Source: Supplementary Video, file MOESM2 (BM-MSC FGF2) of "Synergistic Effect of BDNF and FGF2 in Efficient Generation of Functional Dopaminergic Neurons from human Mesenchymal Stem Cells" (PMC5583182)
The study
The authors culture human mesenchymal stem cells from bone marrow, adipose tissue and dental pulp, treat them for 12 days with a neuronal induction medium (EGF and FGF2, with or without BDNF from day 9), and compare their shape, markers and calcium responses with uninduced cells.

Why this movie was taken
It is one of nine calcium recordings (three cell sources, three conditions). By its caption it shows bone-marrow cells induced with FGF2 without BDNF; no label in the frames confirms the condition. Cells were loaded with the calcium dye Fura Red AM and recorded on a confocal microscope at 488 and 457 nm for 3 min; 50 mM KCl, a depolarizing stimulus, was added after a baseline. The single panel shows green signal, with some bluish specks, over a grey image of the cells. Which channel each colour represents is not stated, so brighter green cannot simply be read as more calcium. Frame interval, moment of KCl addition and scale are not given.

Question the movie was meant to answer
Does the dye signal in these cells change when KCl is added, and if so, in which cells and how?

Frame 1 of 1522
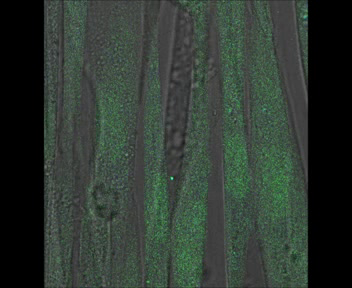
These bone-marrow stromal cells, by caption induced with EGF and FGF2, lie as long, flat, nearly parallel straps separated by dye-free gaps. They keep the spindle form of mesenchymal cells, with no obvious compact neuron-like bodies bearing branched neurites here.

At rest, cells hold cytosolic calcium near 100 nM by pumping it out or into the endoplasmic reticulum. Raising external potassium to 50 mM shifts the potassium equilibrium potential and depolarizes the membrane. Cells with enough voltage-gated calcium channels should then admit calcium, perhaps amplified by store release. KCl therefore tests for a working excitable pathway, though a response alone would not prove neuronal identity. Fura Red emits less under 488 nm excitation when it binds calcium, so a response could appear as dimming or brightening depending on the displayed channel.

The cells are presumably at baseline. Most retain dye, implying that their esterases have trapped it behind intact membranes. Broad brighter zones within several cells probably mark the thicker nuclear region, where more dye lies in the light path, rather than local calcium signals. One granular, narrow cell between the straps carries almost no dye; it may be damaged, dying or poorly loaded. A single frame cannot reveal calcium changes, so each cell's present signal is its own reference.

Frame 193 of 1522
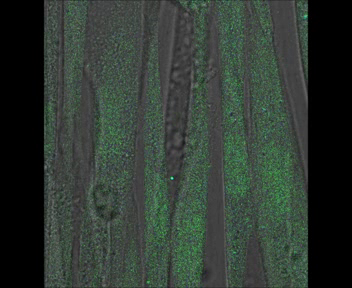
The cells are holding their resting state: no strap brightens or dims beyond the frame-to-frame noise, and no wave passes along a cell or into a neighbour. Calcium entry and leak are probably balanced by pumps in the plasma membrane and endoplasmic reticulum. Either KCl has not been added yet or it has produced no visible response so far. If the frames span the 3 min evenly, this interval is roughly 23 s. In other studies, human marrow stromal cells often show spontaneous calcium oscillations driven by IP3-mediated store release, but these can be minutes apart, so this quiet stretch does not rule them out.

The broad bright zones persist at the same place in the same cells, which favours thickness or dye distribution around the nucleus over transient calcium signals. The straps keep their outlines and dye, with no sign of contraction or membrane rupture. The granular cell remains nearly dye-free, so it cannot report calcium.

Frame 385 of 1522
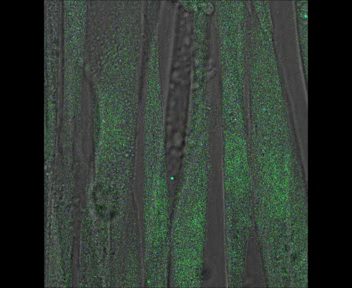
The attached cells still hold their resting balance: averaged over the loaded cells, the dye signal stays within about 1% of its earlier level, and no change starts in one cell and passes to another. The transmitted-light image of the cells dims by about 6% three times, for roughly 1 to 3 s each, in cells and dye-free gaps alike, but the dye signal does not follow. Something is shading the lamp, probably a hand or pipette brought over the dish, so these dips are not calcium transients. By even spacing, about 45 s have now passed, and the cells are probably still at baseline.

The one clear local event is at the upper end of the strap beside the granular cell, where a rounded, clear-edged body swells gradually over about 11 s in the first half of the interval and then stays. It grows in place from a granular, dye-bearing clump, which favours a membrane bleb, formed when cytoplasmic pressure lifts membrane off the actin cortex, over a fragment drifting into view. The clump may belong to a damaged or dying cell. The neighbouring straps keep their dye and outlines, so it does not signal general damage.

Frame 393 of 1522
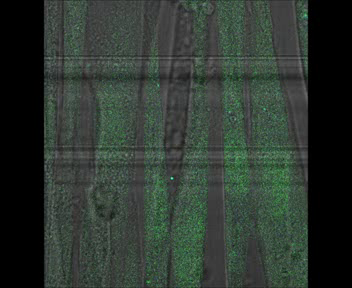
The cells are probably meeting the KCl stimulus about now, but they show no calcium response yet. Dark and bright bands cut straight across cells, dye-free gaps and the granular cell alike, so they reflect a disturbance during scanning, plausibly of the bath or stage as solution was added, rather than a signal within any cell. This favours the earlier quiet stretch being true baseline, though the frames do not confirm the addition.

The interval is only about 1 s if the timing is even, and the bands stay fixed through it, so it may hold just one fresh scan. Raised potassium must first mix to the cell surface. It would then depolarize the membrane within milliseconds, and calcium could build up over the following seconds if enough voltage-gated channels are present. The wide cell's central zone looks slightly duller, but the disturbed image prevents reading that as calcium. The straps remain attached and dye-filled, with no contraction.

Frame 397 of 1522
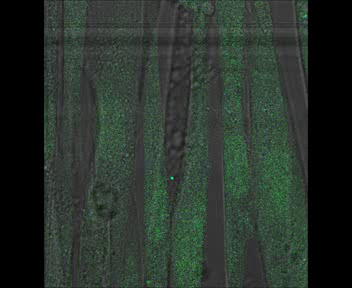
The cells still show no calcium response, and the mechanical disturbance is passing without visibly harming them. The lower bands have gone and a weaker set now crosses cells and gaps near the upper edge, so a fresh scan has been drawn. The straps beneath return with the same outlines, positions and bright nuclear zones. Their adhesions therefore held, which fits a brief jolt or flow pulse, probably from solution being added.

About 0.5 s has passed if timing is even. That would be ample for voltage-gated channels to open once raised potassium reached a membrane, but mixing through the bath could take longer, and this display may miss a small entry. The wide cell's central zone has not dulled further, so its earlier change gains no support as a calcium signal. The rounded body beside the granular cell also stays in place, slightly favouring an attached bleb or fragment over loose drifting material.

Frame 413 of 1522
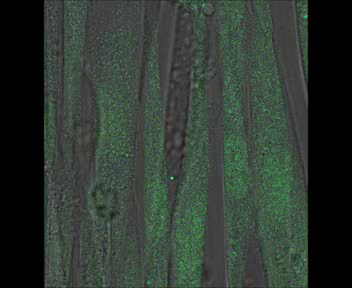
The cells have come through the disturbance and still show no calcium response. The bands are gone by about the middle of this interval, transmitted light returns to its earlier level by the end, and each strap comes back with its edges, attachments and trapped dye intact. A blurred, rounded body, lying out of focus above the cells, now appears over the gap and strap beside the wide cell. It was not there before and is probably debris stirred up by flow, which strengthens the view that solution has just been added.

If the bands marked KCl addition, roughly 3 s have passed since they were first noted, assuming even timing. Strong voltage-gated entry would usually be detectable within seconds once potassium reached the membrane. Incomplete mixing, few calcium channels, or a display insensitive to small entry could each explain the quiet.

The wide cell's central zone is again at its earlier level, so its dulling of about 5% during the disturbance was not a lasting calcium change. A few bright specks low in a neighbouring strap hold the same places they had at baseline, so they are probably fixed vesicles or dye-rich organelles rather than new signals. The oval zone in that strap keeps a sharp edge, which favours dye in or over the nucleus.

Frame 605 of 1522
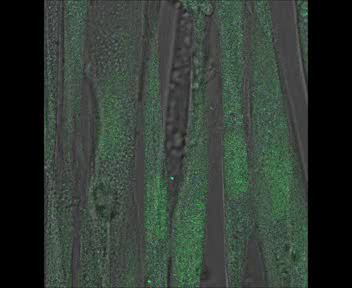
Several narrower cells begin to brighten slowly, from about 15 to 25 s after the banding, while the broad cells hold their level. By the end of the interval, the narrow strap between the wide cell and the granular cell has gained about 17% in its oval zone and a similar share in its cytoplasm. The other strap beside the granular cell and the sharp-edged zone gain a little under 10%. The oval therefore looks more distinct because the whole cell is brighter, not because nucleus and cytoplasm part company.

The transmitted-light grain of the cells, steady until now, also starts to change, and it does so in the granular cell, which holds almost no dye. Calcium cannot explain that, so the focal plane is probably shifting slowly relative to the cells. More calcium should dim Fura Red under its longer-wavelength excitation [PMC4383592], so a brightening would be the wrong sign if that channel dominates the display.

No wave, cell-by-cell onset or sudden jump is visible. If KCl was added at the banding, voltage-gated entry was weak or is hidden in this display. The straps stay attached and dye-filled, without contraction.

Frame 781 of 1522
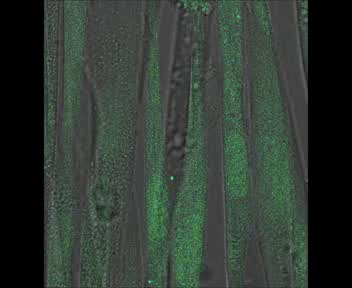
The cells now divide into two groups: the two broad cells fade while the narrower ones brighten, all gradually. The wide cell's central zone loses nearly 40% of its signal, and the far broad strap loses about 12% in its central zone and more in its thinner parts. Meanwhile both straps flanking the granular cell and the strap beyond the wide cell gain roughly 15 to 25%, and the sharp-edged zone gains a little. This is about 45 s after the banding, if timing is even.

A rise in calcium followed by pumping would not obviously sort cells by breadth. A focal plane moving upward through the culture would: it leaves thin, spread cells and cuts through the thicker bodies of domed ones. In support, the grain and edge halos of the transmitted image keep changing together across the field, the dye-poor granular cell included, while the cells do not shift sideways. Different calcium responses in different cells could be superimposed, but a single merged display cannot separate them.

No wave crosses between cells. The straps stay attached, and the rounded body beside the granular cell is still present, so the membranes show no visible failure under the presumed high-potassium solution.

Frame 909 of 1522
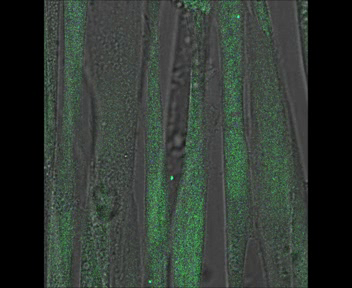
The cells keep drifting apart without any sudden calcium response, about 60 s after the banding if timing is even. The far broad strap now fades fastest, losing about a quarter of its central signal, though that zone still stands well above its cytoplasm. The wide cell loses another third. The narrower straps stay bright: the strap beyond the wide cell continues to rise, while the narrow flanking strap and the sharp-edged zone reach their peak and level off.

The flanking strap on the far side of the granular cell also shows its dye in a narrower, brighter ridge, although its visible outline stays put. That is what a higher optical slice through a domed cell would give, and it argues against real shrinkage. The second displayed signal rises and falls with the main one rather than against it; if it carries the other excitation wavelength, the change is mainly in how much dye lies in the slice, not in how much calcium the dye has bound.

The rounded body beside the granular cell shrinks into the dye-bearing clump and no longer shows a clear free edge. A bleb may have retracted as cortex re-formed beneath it, or it may have left the focal plane. No change passes between cells, and all the straps stay attached.

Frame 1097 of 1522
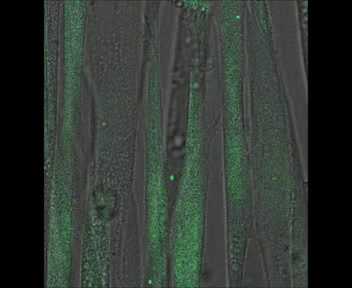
The slow loss now reaches narrower cells, while a few thick ones still gain. The strap with the sharp-edged nuclear zone loses about a fifth to a third along its length, nucleus and cytoplasm together. The narrow flanking strap loses about 30% in its thin upper part but only about a tenth in its thick zone, and the broad cells continue down. The other flanking strap keeps its thick body bright, and the strap beyond the wide cell still rises by about 10 to 20%.

The order follows cell thickness: thin and spread regions go first, then moderately thick ones. The dye profile of the sharp-edged strap narrows by about a sixth, yet its edges in transmitted light do not move inward to match. The cell is therefore probably not shrinking or contracting; the optical slice is passing nearer its top. Bleaching or dye export alone would not make neighbouring cells brighter.

This is about 80 s after the banding, if timing is even. The change is too slow and staggered for typical voltage-gated entry, although a slower store-related calcium entry could lie beneath it. No wave passes between cells, and none visibly contracts or detaches.

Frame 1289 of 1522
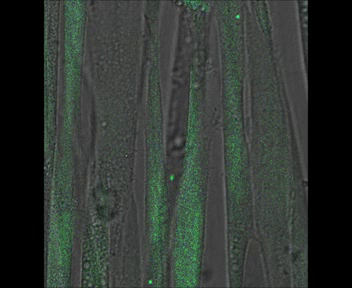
The cells continue the same drift more slowly, with no calcium spike and no recovery toward their earlier signal. The strap with the sharp-edged nuclear zone loses about another fifth and its boundary softens. The narrow flanking strap loses about 15 to 20%, so it no longer stands with the steady cells, and the two broad cells slip by roughly a quarter from levels already low. The other flanking strap's thick body and the strap beyond the wide cell hold within a few percent.

About 105 s after the banding, if timing is even, a brief voltage-gated calcium rise should largely have been cleared by membrane and endoplasmic reticulum pumps, so cells dimmed by calcium would be expected to rebound. None does, though sustained entry under maintained depolarization could also hold a signal down. The transmitted grain is still changing, but more slowly, in step with the slowing dye drift; this coupling favours a focal shift that is settling over dye loss or bleaching. Attachments hold, and the bright cells' retained dye argues against general membrane damage.

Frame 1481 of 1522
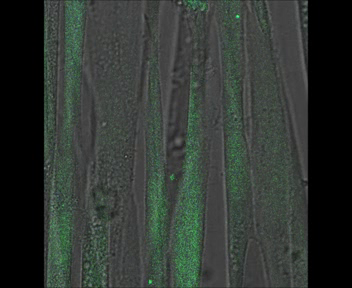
The cells have settled into a near-steady state, with no late calcium spike and no recovery in the dimmed cells. The wide cell and the far broad strap stay faint, the straps flanking the granular cell and the one beyond the wide cell stay bright, and the strap with the sharp-edged zone loses only a few percent.

About 130 s after the banding, if timing is even, the slow fade has largely stopped, and the transmitted-light grain of the cells has stopped changing with it. Steady bleaching or dye export should keep eroding the bright cells, so neither explains the plateau well. A focal plane that has come to rest explains both halves of it. Calcium held at a new balance between entry and pumping could still contribute in some cells, but it would not halt the change in the dye-poor granular cell; the merged display cannot measure that share.

If KCl was added at the banding, these cells gave no visible fast, shared response, as expected if few have enough voltage-gated calcium channels. A small or ratio-only rise could still be hidden. Their retained dye and attachments show that they tolerated the treatment.

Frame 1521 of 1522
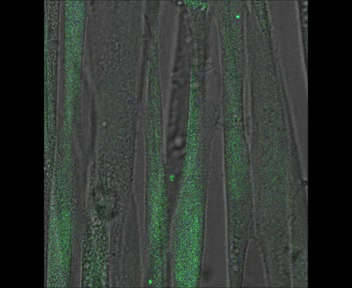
The cells end the recording in the same near-steady state: over these last few seconds no strap brightens, dims or passes a signal to a neighbour beyond the flicker between moments. The strap with the sharp-edged nuclear zone wavers but keeps its zone, the straps flanking the granular cell stay bright, and the wide and far broad cells stay faint.

The movie therefore shows no abrupt, shared dye change after the presumed KCl addition, only a slow divergence: broad, thin cells faded while several thicker ones brightened, some lastingly and some only for a time. A focal plane moving up through the cells explains most of this. The quiet after addition fits marrow cells with too few voltage-gated calcium channels to turn depolarization into a large calcium rise, but it does not prove their absence. Tracing the ratio of the two excitation channels in each cell, with a known addition time, would largely cancel focus and dye content and show whether any calcium change lies beneath. Intact outlines and retained dye show only that most membranes held for these minutes.

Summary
Bone-marrow stromal cells keep resting calcium low by pumping it out or into the endoplasmic reticulum. KCl depolarizes the membrane, and enough voltage-gated calcium channels would turn that into a rapid calcium rise. Times assume 3 min spread evenly over the frames.

The spindle-shaped cells held a steady dye signal until about 46 s (frame 393). Transmitted light had already dimmed briefly three times from about 29 s, as if something passed over the dish. At 46 s bands crossed cells and gaps alike, and by frame 412 a blurred body was drifting over the cells, so solution was probably added then. No fast dye change followed.

From about 17 to 25 s later the narrower cells brightened slowly, and from about 29 s the broad cells faded. By the end the wide cell's central zone had lost about 80% of its signal, the far broad strap about 70% and the sharp-edged zone about 35%. The thick body of one strap flanking the granular cell had gained about 30% and the strap beyond the wide cell about 65%; the other flanking strap's zone rose by nearly 40%, then returned to its starting level. The drift had largely stopped by about frame 1290.

The transmitted-light grain changed over the same period, even in the dye-poor granular cell, without sideways drift. Dye profiles narrowed while cell edges stayed in place. A focal plane rising through domed cells explains most of this.

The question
The movie answers this partly. The dye signal changes after the presumed KCl addition, but slowly, in opposite directions in different cells, and together with a focal shift. Frames 393 to 520 show no prompt response in any cell. No wave or recovering transient appears later.

This argues against a large, shared voltage-gated calcium rise, but not against small or slow calcium changes hidden under the focal shift. The second displayed signal rises and falls with the main one; if it is the other excitation channel, that too points to the amount of dye in the slice rather than calcium. The addition time is inferred and the channels are unidentified. Three sister recordings, including uninduced marrow cells, show the same change of grain with mixed brightening and dimming, so a slow change of this kind is not evidence of induced excitability.

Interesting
First, broad cells dimmed while narrower ones brightened (frames 605 to 1097). The divergence is certain, and a higher focal plane is its likeliest main cause. Cells may still differ in calcium handling. Ratio traces with a focus lock and a calcium-insensitive dye would separate these.

Second, a rounded body swelled in place over about 11 s beside the granular cell before the presumed KCl addition (frames 205 to 300), stayed for about a minute, and lost its clear edge between about frames 800 and 900. Its growth is visible and fits a bleb; its disappearance may be retraction or loss of focus. A membrane dye and z-stacks would tell.

Third, dye profiles of several cells became slimmer by frame 1097, in one place by about half, yet their outlines did not. This makes osmotic shrinkage or contraction unlikely as the main cause, although a small volume change cannot be excluded. Volume imaging with isosmotic KCl and mannitol controls would test it.

